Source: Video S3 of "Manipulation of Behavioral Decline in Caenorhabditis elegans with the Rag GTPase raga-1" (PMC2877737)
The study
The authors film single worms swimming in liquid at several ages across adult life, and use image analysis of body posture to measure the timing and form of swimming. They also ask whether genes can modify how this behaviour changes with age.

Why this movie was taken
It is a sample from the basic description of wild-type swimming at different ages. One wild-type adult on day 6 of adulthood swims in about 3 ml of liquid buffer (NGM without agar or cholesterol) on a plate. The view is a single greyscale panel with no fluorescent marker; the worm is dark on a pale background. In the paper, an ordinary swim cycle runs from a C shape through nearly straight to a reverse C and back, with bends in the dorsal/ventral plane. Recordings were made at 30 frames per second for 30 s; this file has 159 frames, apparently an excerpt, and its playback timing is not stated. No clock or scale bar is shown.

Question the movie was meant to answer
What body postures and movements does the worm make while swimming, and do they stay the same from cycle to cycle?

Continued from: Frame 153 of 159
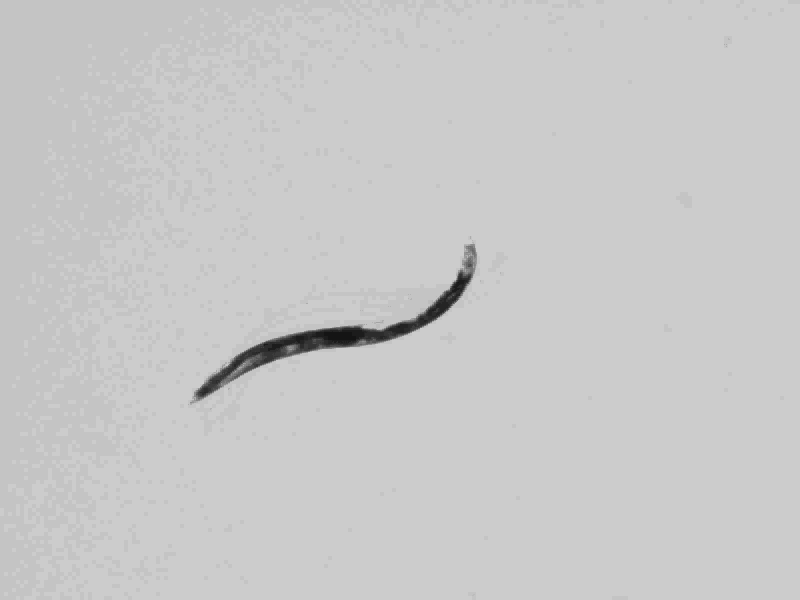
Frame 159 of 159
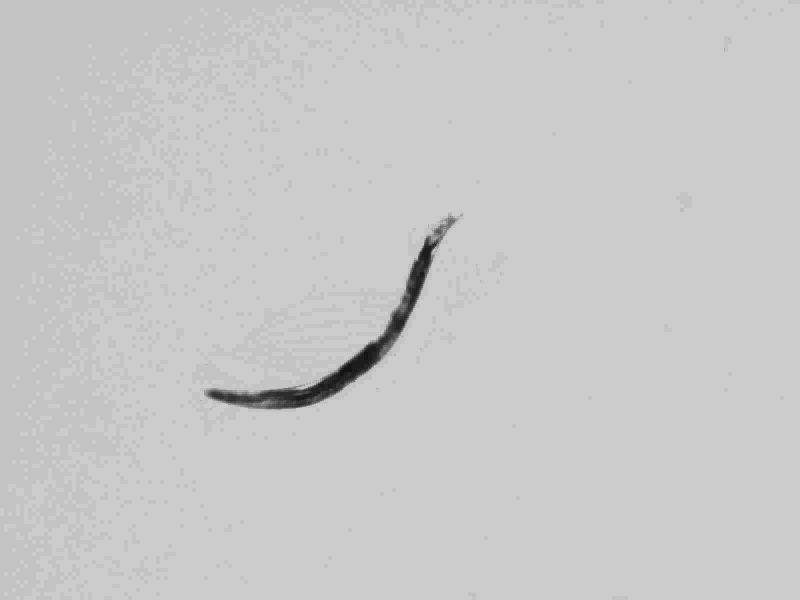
The worm completes the patch-side bend and begins to release it, so alternation continues at its usual pace after the third pause. The front-half curve deepens to nearly 90° by frame 156, about twice the bend before it, while the tail loses its old arc. The bend spreads into a broad C by frames 156–157, then moves behind midbody. The head opens at frame 158 and tips outward at 159 as the front half straightens rapidly, probably through a new head command helped by elastic recoil. That is about seven frames after the head reversal at 151, an ordinary half-cycle.

The midbody clear area fades from the concave flank by about frame 154 and a faint slit shows on the convex flank, much as at frames 25–31. A partial roll therefore probably follows this pause too.

Across the excerpt, bends recur every seven to eight frames, but one is missing from the side view in each of three pauses, each when the body is shortest and seen from its dorsal or ventral face. The visible posture is not fully stereotyped, yet the rhythm probably is: the irregularity fits a rolling bending plane better than failed switching at the head. One animal cannot show whether age plays a part.

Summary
Head motor circuits in this day 6 worm probably start each bend, and body-wall muscle carries it toward the tail. From other work, cholinergic neurons excite muscle on one side, GABAergic neurons help relax the other, and stretch feedback helps relay the bend. Neither neurons nor muscle activity are visible here; I infer them from posture.

The worm passes from C through shallow S to reverse C every 14–15 frames (about 0.5 s if playback matches the 30 frames per second recording). Regular swimming is broken three times, at about frames 13–20, 86–94 and 138–145. Each time the body looks straight or the head kinks, the outline shortens by a fifth to a quarter, and the next opposite bend comes 14–15 frames after the last one, exactly two ordinary half-cycles. One beat is therefore missing from view, but all the other bends stay on a single steady beat of about 7.4 frames. The visible bends become shallower before the second and third pauses and deepen after them.

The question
The movie answers partly. The worm makes alternating C-shaped bends joined by a shallow S, with the head leading, rather than only a straight intermediate. Many cycles are similar: frames 46 and 61 match, as do 55 and 70. The tail half usually bends less than the front, in similar proportion near frames 65, 108 and 122. The visible postures do not all stay the same, because of the three pauses and the changing bend depth around them, but the rhythm does. In the day 1 movie of the same study, about eight and a half cycles pass with no such shortening or missing beat. One short excerpt per age cannot show whether age causes the difference.

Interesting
1. The missing beats fall when the outline is shortest (frames 16, 91 and 143). The worm probably makes those bends edge-on to us as it rolls, rather than stopping. A three-dimensional study of one swimming worm found that its bending plane turns once in about 8.5 swim cycles [PMC6040744]; here the first and third pauses, which show the same face, are about 8.6 cycles apart. I am fairly sure of the timing and moderately sure of the cause. Simultaneous side-view filming would test it.

2. At each pause the dark gut crosses from one flank in front to the other behind, and the pattern is mirrored at the second pause. This fits the known left–right swap of gut and gonad arms [PMC5104504], so the worm is probably seen from its dorsal or ventral face, then the opposite one, then the first again. It may have rolled through a full turn, or there and back. A fluorescent ventral-cord marker would decide.

3. The head kinks toward the side just used at frames 91 and 142. Tilt could exaggerate a small angle, but head circuits may instead repeat a command or explore. I am unsure. Calcium imaging of head motor neurons and muscle during swimming, with depth recorded, could separate these.

